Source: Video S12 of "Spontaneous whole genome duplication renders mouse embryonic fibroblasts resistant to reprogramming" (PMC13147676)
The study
The authors culture primary MEFs, follow cells with one or two nuclei, and test how genome doubling, p38 inhibition and p53 knockdown relate to reprogramming to pluripotent stem cells by retroviral Sox2, Klf4 and Oct4 in iCD1 medium.

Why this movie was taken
It belongs to the p53 experiment (Videos S11–S12: p53 shRNA and its control). File order suggests S12, probably the p53 knockdown, but the file caption does not confirm the condition. MEFs carry the Oct4-GFP reporter (green, pluripotency reporter); H2B-mCherry (red/orange) marks nuclei; grey is the transmitted-light, phase-contrast image. Single panel, Incucyte imaging. The printed clock runs from 0 d to 9 d, about 1 h per frame judging by frame count; it appears to cover two days of viral infection, then seven days of iCD1 induction. Scale bar 300 µm.

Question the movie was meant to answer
What happens to a tracked MEF, its nuclei and any descendants over this period, and does Oct4-GFP appear?

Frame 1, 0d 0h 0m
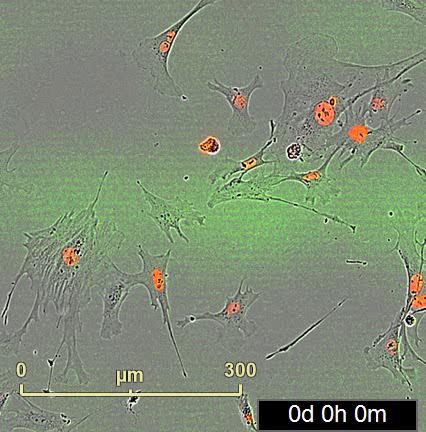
These are primary mouse embryonic fibroblasts, adherent connective-tissue cells that crawl by pushing out lamellipodia and pulling on actin-myosin cables anchored to the dish. H2B-mCherry sits in chromatin and so reports nuclear number, size and division. Oct4-GFP should switch on only if a cell reactivates the pluripotency network. Retroviral Sox2, Klf4 and Oct4 are meant to drive that change. Retroviruses of this type generally need mitosis to integrate, so division matters early. p53 normally halts or kills stressed, damaged or tetraploid cells. If this is the knockdown, the test is whether weakening that brake lets genome-doubled cells keep cycling and reprogram.

At the start of the infection period the culture is sparse and fully fibroblastic, with spindle-shaped and spread cells and no compact colonies. The population is already uneven: one spread cell shows ridges that are probably stress fibres, and another very broad cell has a large nucleus with a small H2B-positive body beside it, possibly a micronucleus. An elongated cell holds two adjoining nuclear profiles, so it may be binucleate. Some cells lack visible H2B signal. One isolated, rounded H2B-positive cell could be mitotic or dying. No cell shows Oct4-GFP; the diffuse green-channel haze also covers cell-free dish, so it is background.

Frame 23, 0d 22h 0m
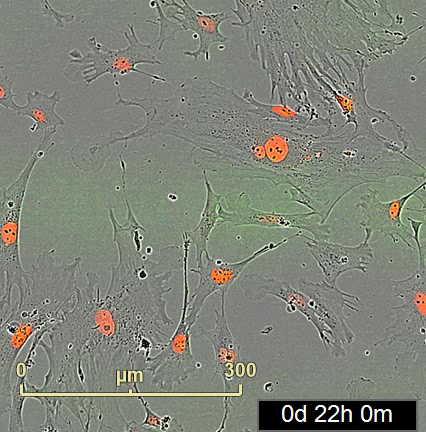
The giant fibroblast has probably become binucleate by taking in a neighbour's nucleus, not by dividing. It first pulls itself into a narrow rod at 1 h, its nucleus stretched, then respreads by 2 h and flattens to roughly 400 µm across. As its lamella spreads, the nucleus of a small neighbour comes to lie inside the giant's outline by 4 h. By 5 h the giant's main nucleus has moved up to it, and no separate neighbour is visible afterwards. The smaller H2B-mCherry nucleus then stays against the large one. Cell fusion fits best; engulfment or simple overlap is possible. The original satellite lies on the opposite side and breaks up into specks after about 12 h, so it was probably a micronucleus or ingested chromatin.

The giant never rounds for mitosis at the hourly frames, which suggests arrest or a slow cycle, perhaps senescence-like, though p53 status is unconfirmed. Dark perinuclear granules, probably vesicles or lysosomes, gather and later disperse.

A dim neighbour does divide at 1 h, leaving two small cells that separate by 2 h. Others crawl and reshape, and a dark, clumped cell at 18 h may be dying. Oct4-GFP remains off, as expected this early.

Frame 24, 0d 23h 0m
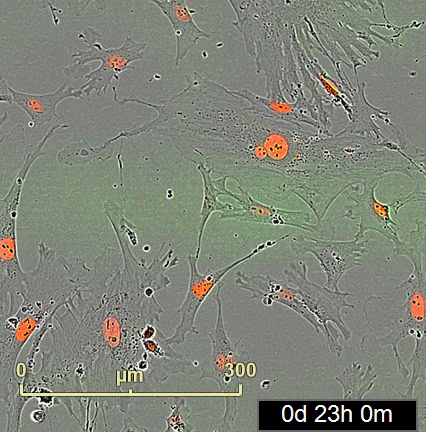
A slender fibroblast beside the large, granular spread cell has abruptly given up its spindle shape. An hour ago it had a long process and an oval H2B-mCherry nucleus. Both are gone, and two compact, dark H2B-positive bodies now sit nearby at the spread cell's edge, with a thin sheet of cytoplasm beside one. This could be a quick mitosis, with the cell detaching, rounding and dividing between frames, since fibroblast mitosis often takes about an hour. It could equally be contraction and apoptosis, because the bodies are small, unequal in H2B signal and lie near earlier dark debris. Respreading with smooth nuclei would support division; shrinkage or fragmentation would support death.

The giant fibroblast remains in interphase with its large and small H2B bodies still touching, so the pair is stable. Fewer H2B-positive specks are visible in its cytoplasm, perhaps cleared or simply out of focus. Other fibroblasts keep extending and retracting processes, and no cell shows Oct4-GFP above background.

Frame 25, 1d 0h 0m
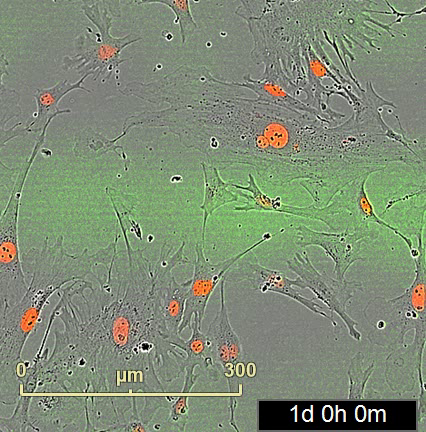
The slender fibroblast beside the granular spread cell most likely completed mitosis. Where two compact, dark H2B-mCherry bodies lay an hour ago, two small cells are now flattening, about 60 µm apart, each with one smooth oval nucleus containing dark, nucleolus-like spots. Decondensed chromatin and re-adhesion fit daughters entering G1 and make the apoptosis reading in the last note unlikely. One nucleus per cell suggests cytokinesis succeeded, so this looks like ordinary proliferation, not genome doubling. It would also give retrovirus a chance to reach chromatin, though infection is not visible here.

The giant fibroblast did not divide. Its smaller H2B body also carries nucleolus-like spots and is nearly as large as a small neighbour's nucleus, so it is probably a second, unequal nucleus, not a tiny micronucleus. Above it, a cell with a narrow, dark nucleus has respread and its nucleus is oval again. The green haze brightened over bare dish too, so it is background, not Oct4-GFP.

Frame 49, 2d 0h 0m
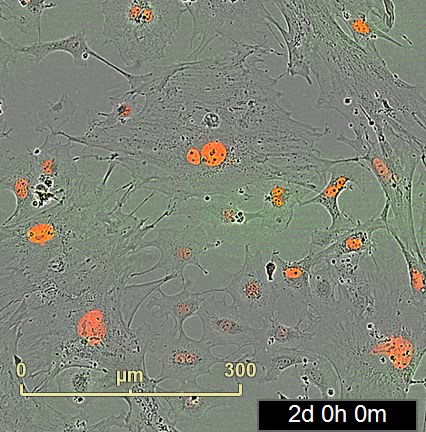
Binucleate cells arise and persist in this culture while the giant fibroblast stays in interphase. A bright H2B-mCherry fibroblast with a single nucleus at 1d 9h appears to round at 1d 10h, reattaches at 1d 11h and holds two nuclei in one small body by 1d 12h. This fits mitosis with failed cytokinesis, a direct route to genome doubling, though identity across the hourly gap is inferred. Another small cell below the giant already has two clear nuclei by about 1d 5h, with no rounding just before. Division also succeeds: a dim cell contracts at 1d 6h around two H2B bodies, and two small cells lie there by 1d 8h.

The giant keeps both nuclei. The smaller one separates slightly at 1d 18h–21h, then lies close beside the larger again, and both travel with the same cytoplasm, which strengthens the reading of one binucleate cell. Microtubule motors and actin flow probably move them.

Near the bottom, broad cells carry very large nuclei, one strongly lobed, suggesting polyploidy or abnormal mitosis, though H2B area alone cannot measure DNA content.

As infection probably ends, the denser culture remains fibroblastic, without compact colonies or cell-restricted Oct4-GFP.

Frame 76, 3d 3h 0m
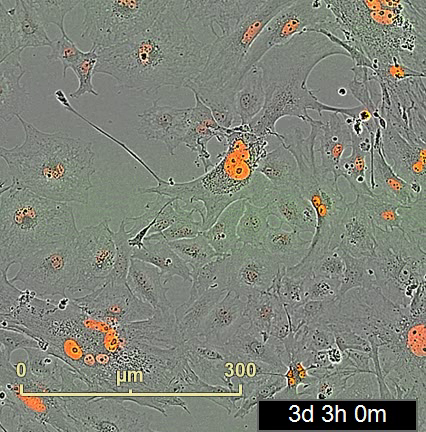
Abnormal mitosis and death accompany the giant fibroblast's contraction. A cell at lower right with one large nucleus of about 400 µm² rounds at 2d 11h. By 2d 13h several small H2B-mCherry nuclei sit clustered there, apparently in one cell, which fits a multipolar or failed mitosis without complete cytokinesis. The binucleate cell formed at about 1d 12h fares worse: at 2d 1h it is a dark, ragged ball, and its shrunken H2B-rich remnant lingers for hours, so it probably died. The other small binucleate cell keeps its pair.

The giant gradually changes from a broad sheet into a contracted body, granules crowded around its nuclei and a thin tail stretched behind, probably through actomyosin pulling. Two nuclei are distinguishable through 2d 21h; from 2d 22h they look like several unequal, nucleolus-bearing profiles. No mitotic rounding appears in the hourly frames, so lobulation or overlap fits. The large cell at lower left takes in a neighbour's bright nucleus between 2d 7h and 2d 11h, probably by fusion.

Around them, small, mostly H2B-dim cells pack into a more cobblestone-like layer through division, migration or both; an early mesenchymal-to-epithelial shift is possible. Oct4-GFP stays off above the background haze.

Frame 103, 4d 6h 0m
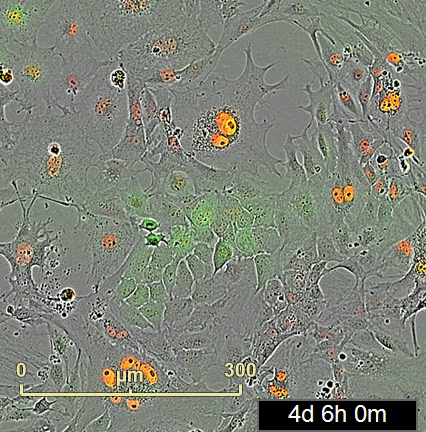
A patch of small, H2B-mCherry-dim cells has probably begun activating Oct4-GFP, about two days into the likely iCD1 phase. Between 3d 16h and 3d 21h the cells tighten into an epithelial-like island with sharp shared borders. The first cells brighten above their neighbours by about 3d 22h, and GFP then becomes clearer across the island, differing from cell to cell, which background haze would not do. In other MEFs in iCD1, a mesenchymal-to-epithelial transition also appears early (PMC9027986), so the compaction fits. The island is proliferating: rounded cells and close pairs recur in it from 3d 17h, and pairs flatten within about an hour, as young daughters do.

Activation is not unique to the island. Near the upper-left edge, an H2B-bright cell with flat, fibroblastic cytoplasm also gains Oct4-GFP by about 4d 4h–6h.

The giant fibroblast does not join in. It moves away from the island, pulls in its tail and respreads, and its nuclear cluster resolves into two main bodies, so the earlier extra profiles were probably lobes or overlaps. The smaller binucleate cell keeps its pair, and the lower-left cell keeps a ring of nuclei. None of these shows clear Oct4-GFP, and the island's ancestry cannot be assigned.

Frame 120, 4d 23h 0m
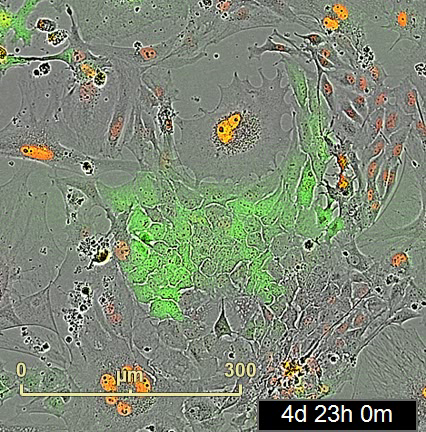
The small-cell island is strengthening its Oct4-GFP program, with the reporter now well above the haze but uneven. Brightening appears first on the side away from the small binucleate cell, then spreads across the island by 4d 23h, while cells pack more tightly. GFP also rises in elongated cells beside the giant fibroblast and in cells at the upper-left edge, so reporter activity is not limited to epithelial-like cells. The two shrunken bright cells are gone by 4d 9h, with flat cells in their place, and other compact GFP-positive cells appear transiently, which favours division, though daughters cannot be traced.

The smaller binucleate cell is probably in mitosis. It keeps two smooth nuclei until 4d 22h; an hour later it is dark and contracted, with two small, irregular H2B-mCherry masses about 30 µm apart. Condensed, separated chromatin fits late mitosis, though collapse is not excluded from this frame. The lower-right multinucleate cell instead breaks into bright fragments, probably dying.

The giant fibroblast rounds its outline and shuffles its two nuclei around its granules. It and the ring-nucleated cell remain without clear Oct4-GFP.

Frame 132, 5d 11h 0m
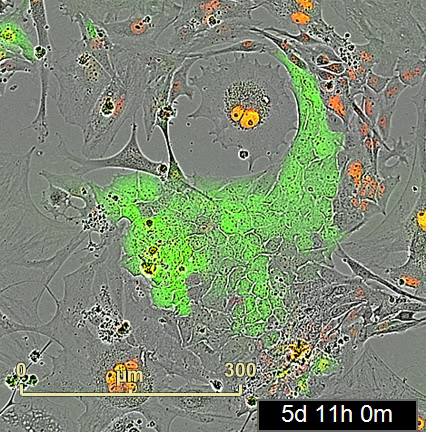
The Oct4-GFP-positive population becomes a continuous epithelial-like sheet. The reporter strengthens across the island, and the formerly spindle-shaped cells beside the giant fibroblast become shorter and more polygonal as they brighten. That order suggests that, here, reporter activation began before epithelial packing was complete. At the far edge, H2B-positive bodies stay condensed after 5d 3h and end up within or on the sheet, probably remains of dying cells. The GFP-positive cells at the upper-left edge also brighten, apart from the sheet.

The small binucleate cell completes its division. By 5d 0h two cells respread about 50 µm apart, each with one H2B-mCherry nucleus carrying several small nucleoli where each parent nucleus had one prominent one. Both nuclei enlarge over the following hours and end about 95 µm apart. In other binucleate cells, the chromosome sets can share one spindle, giving tetraploid daughters, but ploidy is not measured here. Neither shows clear Oct4-GFP.

The giant fibroblast retracts from its neighbours, leaving bare dish, while its two nuclei rotate around each other without dividing. It and the ring-nucleated cell remain Oct4-GFP-negative.

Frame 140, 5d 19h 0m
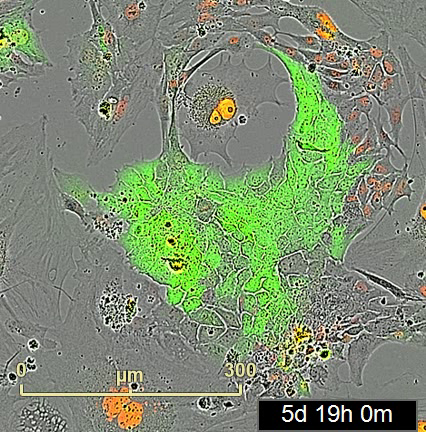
Both large-nucleus daughters of the binucleate cell probably die about 15 h after their birth. Their nuclei become coarse by 5d 12h–13h. At 5d 14h both are rough, bright-edged balls, blebbed like dying cells here and unlike the smooth rounded cells that yield daughters within about an hour. The lower ball drifts tens of micrometres in two hours and is gone by 5d 17h; the upper one blebs further and is gone by 5d 18h. The small H2B-mCherry nuclei nearby were already there and do not clearly increase, so they are neighbours, not progeny. In other fused mouse fibroblasts, tetraploid cells are often eliminated through p53 after faulty mitosis (PMC3248137), but neither ploidy nor p53 is reported here. A small flank cell, by contrast, shows a metaphase-like plate at 5d 17h.

The ring-nucleated cell contracts at 5d 12h–14h, then respreads as one cell with two coarse nuclear masses and small H2B specks. This suggests mitosis without cytokinesis, possibly leaving micronuclei, though simple contraction could also regroup its nuclei.

Oct4-GFP brightens and extends along the sheet's outer border, while some packed cells inside stay dim. The giant fibroblast only rotates its two nuclei, without dividing or showing Oct4-GFP.

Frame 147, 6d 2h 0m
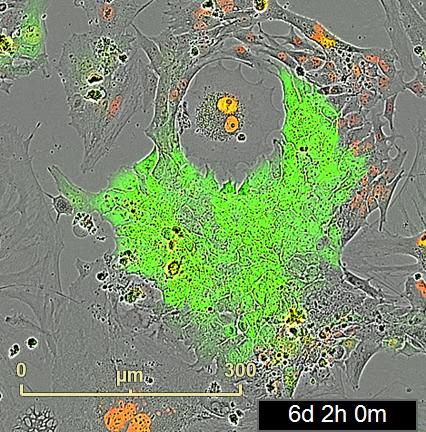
The reprogramming sheet makes Oct4-GFP stronger and more uniform, as dim cells inside it and along its lower border brighten, most clearly by 6d 0h. Many bright phase borders fade at the same time, so the cells probably flatten and seal tightly against one another, as pluripotent colonies often do. Recruitment is incomplete, because a small central group and cells at the lower right stay dim. Most H2B-mCherry-positive cells along the outer flank also remain GFP-negative despite touching the sheet, so contact alone does not switch on the reporter. One or two H2B-positive nuclei at the interface lie within GFP signal from about 5d 21h, either activating the reporter or overlapping GFP-positive protrusions. Display saturation may exaggerate the uniformity.

The giant fibroblast reverses its earlier retraction. Its spiky, concave edge advances into a rounded lamella, which fills the gap and meets the sheet by 6d 2h along a jagged boundary, where GFP-positive cells form pointed protrusions or folds. Its two nuclei pivot and separate slightly without rounding or division. It remains Oct4-GFP-negative, so still motile but apparently arrested or slow-cycling. The former ring-nucleated cell also keeps its coarse, lobed nuclei without dividing.

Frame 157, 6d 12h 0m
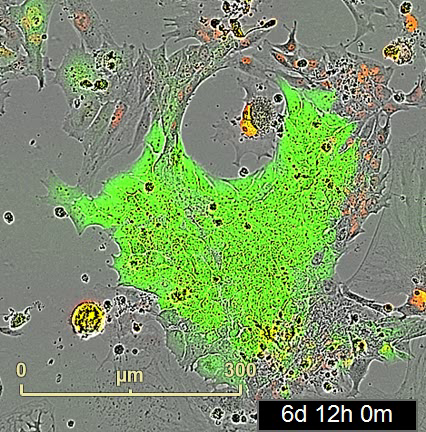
The sheet continues recruiting cells to the Oct4-GFP state while the two large multinucleate cells contract. The dim central group shrinks to small patches and cells along the lower edge brighten, so neighbours are converting, being replaced or both. Compact dark bodies come and go within the sheet, consistent with mitoses, though shed dying cells could look similar.

The former ring-nucleated cell keeps its coarse nuclei until 6d 7h. At 6d 8h it pulls into a contracted body with a long retraction process, its H2B-mCherry still clumped inside, and by 6d 9h it is a sphere on a stretched fibre that thins at 10h and is gone by 11h–12h. It remains round, about 45–50 µm across, so either another mitotic attempt or detachment before death fits; respreading would favour mitosis.

The giant fibroblast keeps the gap filled until about 6d 5h, then suddenly withdraws by 6d 6h, exposing about 5,000 µm² of dish. It partly respreads by 10h and pulls back again into a small star-shaped body by 12h, its two nuclei pressed against the granules. The sheet holds a smooth concave edge, probably under actomyosin tension. The giant neither divides nor shows Oct4-GFP.

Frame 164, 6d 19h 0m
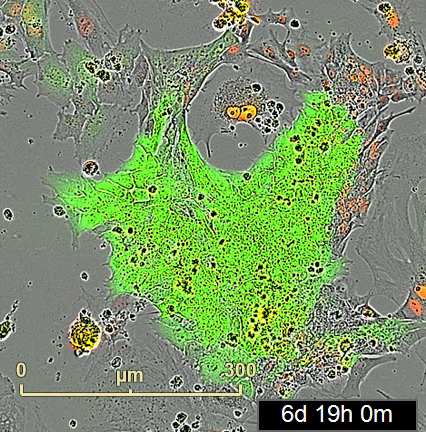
The giant fibroblast recovers from its contraction, while the former ring-nucleated cell is probably dying. The giant's star-shaped body flattens again by 6d 14h and its granules loosen. Two smooth H2B-mCherry nuclei with clear nucleoli sit side by side, so the cell remains in interphase. Its lower lamella later pulls into a concave arc between retraction tails. Round bodies gather at its flank, probably detached dying cells or debris. It still lacks Oct4-GFP.

The H2B-rich sphere stays round and becomes irregular and blebbed. After roughly ten hours without respreading, death after a failed or prolonged mitosis, or after simple detachment, is now likelier than a productive division.

The sheet's lower margin and a patch of its right border gain Oct4-GFP, but a dim strip entering from above and the H2B-positive flank cells still resist. Compact dark bodies become more numerous in its right arm and lower centre; division, shedding or both could explain them. To its left, an H2B-positive spindle cell narrows and vanishes by 19h as a rounded H2B-positive cell appears nearby, possibly entering mitosis.

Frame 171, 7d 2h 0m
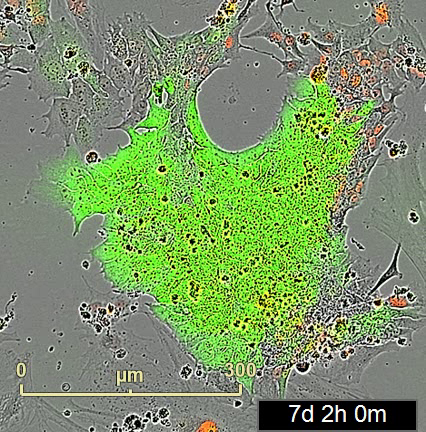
The giant binucleate fibroblast loses its hold on the dish and is gone, without producing attached daughters or showing Oct4-GFP. It stays flat, its two nuclei side by side, until 6d 21h. An hour later it has contracted into a narrow dumbbell, with one H2B-mCherry nucleus apparently pulled into a bulb that still shows a nucleolus-like spot, so this looks like collapse in interphase, not anaphase. By 6d 23h it is a rounded, blebbed ball, and by 7d 1h it has left bare dish with a little residue. Death and detachment fit best, though a detached cell could survive. A smaller H2B-rich body then appears on the sheet's nearby tip, possibly its remains.

The former ring-nucleated cell's sphere also disappears by 7d 1h, leaving debris, which supports the death reading. The rounded cell beside the sheet has not divided, so it was probably not entering mitosis.

The Oct4-GFP sheet keeps its smooth, probably tensioned arc around the vacated space. The dim strip and the H2B-positive flank still resist reporter activation.

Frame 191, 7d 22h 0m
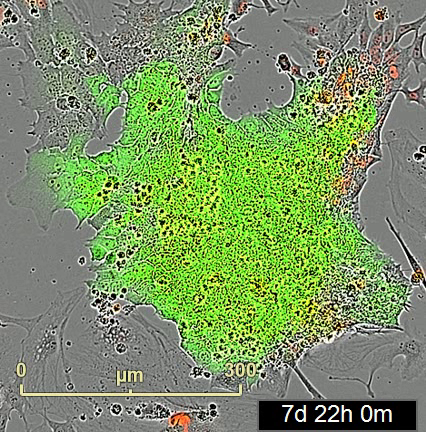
The Oct4-GFP sheet keeps growing and closes in on the cells that had resisted, its area rising by about a fifth. Its upper-left lobe extends as GFP-positive cells with clear polygonal outlines, so flatter, motile cells at the border carry the reporter too. The dim strip entering from above thins from a broad wedge to a narrow cord, through conversion, displacement or loss of its cells. The sheet's arc also advances about 50 µm into the giant fibroblast's vacated space, and with cells entering from the sides the bare area shrinks by nearly three-quarters. The taut arc becomes shallower and creased, so crawling and crowding now seem to outweigh edge tension.

Turnover accompanies this growth. In the lobe, a compact dark body at 7d 12h is followed by a close pair at 15h and flat cells by 22h, suggesting mitosis. Along the left flank, rounded bodies persist among cells with patchy GFP, which better fits death or shedding.

At lower right, the dim zone shrinks as GFP-positive cells fan outward. The H2B-mCherry flank narrows and its upper part fills with condensed bodies, probably dying cells; it still contributes little clear Oct4-GFP.

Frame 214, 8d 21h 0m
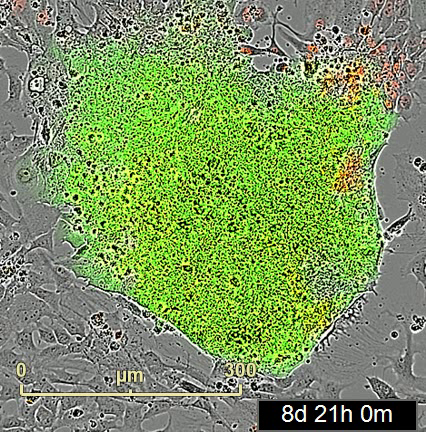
The Oct4-GFP sheet matures into one compact, dome-edged colony, its area growing by about a quarter. Its upper-left lobe closes the remaining holes by about 8d 6h, and its broad polygonal cells then become small, densely packed cells with indistinct borders, as in pluripotent colonies, probably through division and stronger E-cadherin adhesion. In other MEFs in iCD1, dome-shaped Oct4-GFP colonies are the usual sign of reprogramming (PMC9027986). The dim cord shrinks to a slit and is nearly gone by 21h. The giant fibroblast's space fills largely by 10h, with weaker reporter signal there.

Parts of the margin contract even as the colony expands. The lower-right corner withdraws about 75 µm, mainly between 8d 1h and 8d 5h, leaving retraction fibres, and the left lamella pulls back, so the colony probably now holds together more strongly than it grips the dish there.

GFP-positive cells enclose the lower H2B-mCherry patch, whose signal overlaps GFP, so these cells may be double-positive, trapped or remains; the upper patch is mixed with condensed bodies. Outside, small, mostly H2B-dim fibroblasts fill the lower-left dish without Oct4-GFP, and reporter signal now lies almost entirely in this one colony.

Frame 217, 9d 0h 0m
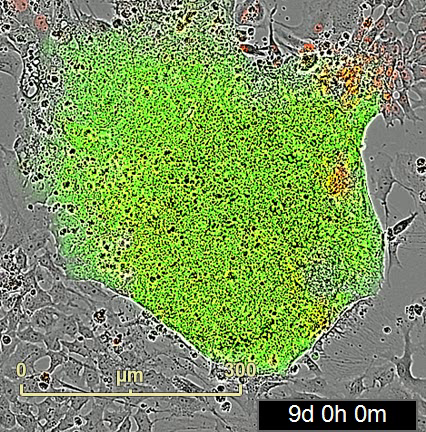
The Oct4-GFP colony still expands slightly overall, but its right shoulder pulls in, holding together better than it grips the dish. Between 8d 22h and 23h the upper-right corner lets go, and by 9d 0h the neighbouring margin has drawn in about 30 µm into a smooth, bright-edged arc, as expected if an actomyosin cable runs along it. The enclosed H2B-mCherry patch shifts inward about 10 µm with that edge, so it is mechanically part of the colony; its cells could be double-positive, or simply lie under or over reprogrammed cells. The lower-left margin instead fills its ragged notches, while rounded bodies persist along the left flank.

At the endpoint, reprogramming has succeeded locally, but not in the giant binucleate fibroblast, which was lost GFP-negative. The smaller binucleate cell's two daughters were also lost without clear Oct4-GFP, so neither followed binucleate line visibly feeds the colony. The colony's founders cannot be traced, and no control is shown here, so this field cannot establish p53's effect.

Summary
Mouse fibroblasts exposed to Sox2, Klf4 and Oct4 can leave their migratory state, pack like an epithelium and reactivate endogenous Oct4, which Oct4-GFP reports. In this field, the cells stay fibroblastic and GFP-negative through the probable infection period (0–2 d), while the culture becomes denser. Small, mostly H2B-mCherry-dim cells tighten into a dividing island between 3d 16h and 3d 21h, and GFP appears in single cells by about 3d 22h and is clear by 4d 6h. The reporter-positive sheet is continuous by 5d 11h (about 0.05 mm²), nearly uniform in its interior by 6d 19h, and one compact colony of about 0.17 mm² by 9d. Cell division, recruitment of neighbours and merging could all have contributed.

Cells with several nuclei take other courses. The giant fibroblast, probably made binucleate early by fusing with a neighbour, crawls, contracts and respreads without visible division, then collapses, blebs and detaches by 7d 1h. A smaller binucleate cell divides near 4d 23h into two mononucleate daughters, but both round, bleb and disappear between 5d 14h and 5d 18h, probably dying. A multinucleate cell apparently attempts mitosis without cytokinesis near 5d 13h, rounds by 6d 9h and probably dies.

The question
The movie answers this partly. If the giant fibroblast is the tracked MEF, its fate is fairly clear: it keeps two unequal nuclei and is lost by 7d 1h with no visible division or attached daughters and no clear Oct4-GFP. Its cell-cycle state and death are inferred. The smaller binucleate cell is the one that divides, but its visible lineage ends GFP-negative. Oct4-GFP does appear nearby and fills the colony at 9d 0h, yet its founders cannot be traced. Ploidy is unmeasured and the condition is unconfirmed. In the companion file (Additional file 13, probably Video S11), a flat binucleate cell raises Oct4-GFP from about 5d 22h, peaks near 6d 22h and fades by 8d 4h without visible division, and GFP-positive area stays small. That contrasts with the large colony here, but one field each, with unconfirmed labels, cannot establish p53's effect.

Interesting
First, reporter activation probably has several origins. An H2B-positive cell at the upper-left edge gains Oct4-GFP by about 4d 4h–6h, well apart from the island, and flat GFP-positive cells persist there until the growing colony takes over that area. Separate activation seems likely, but merging is uncertain. Heritable barcodes and antibody staining for NANOG could test origin and true pluripotency.

Second, along the sheet's right arm, GFP rises in elongated cells before they become polygonal (4d 23h to 5d 11h). Reporter activation may not require completed epithelial packing. I am moderately confident, because cell replacement is possible. Single-cell tracking with an E-cadherin reporter would establish the order.

Third, extra nuclei seem to arise here by different routes: a neighbour's nucleus joining the giant by 5 h, probable cytokinesis failure at 1d 10h–12h, and a faulty mitosis at 2d 11h–13h. The followed cells mostly end in death, and the one clear division of a binucleate cell gave daughters that were lost about 15 h later. Fused mouse fibroblasts are often eliminated after multipolar mitosis through p53, and p53 loss lets some survive (PMC3248137), so such deaths in a knockdown would be informative. Confidence is moderate for the routes and fates, low for ploidy. Faster imaging with membrane, tubulin and FUCCI reporters, with p53 staining and chromosome counts, would test this.

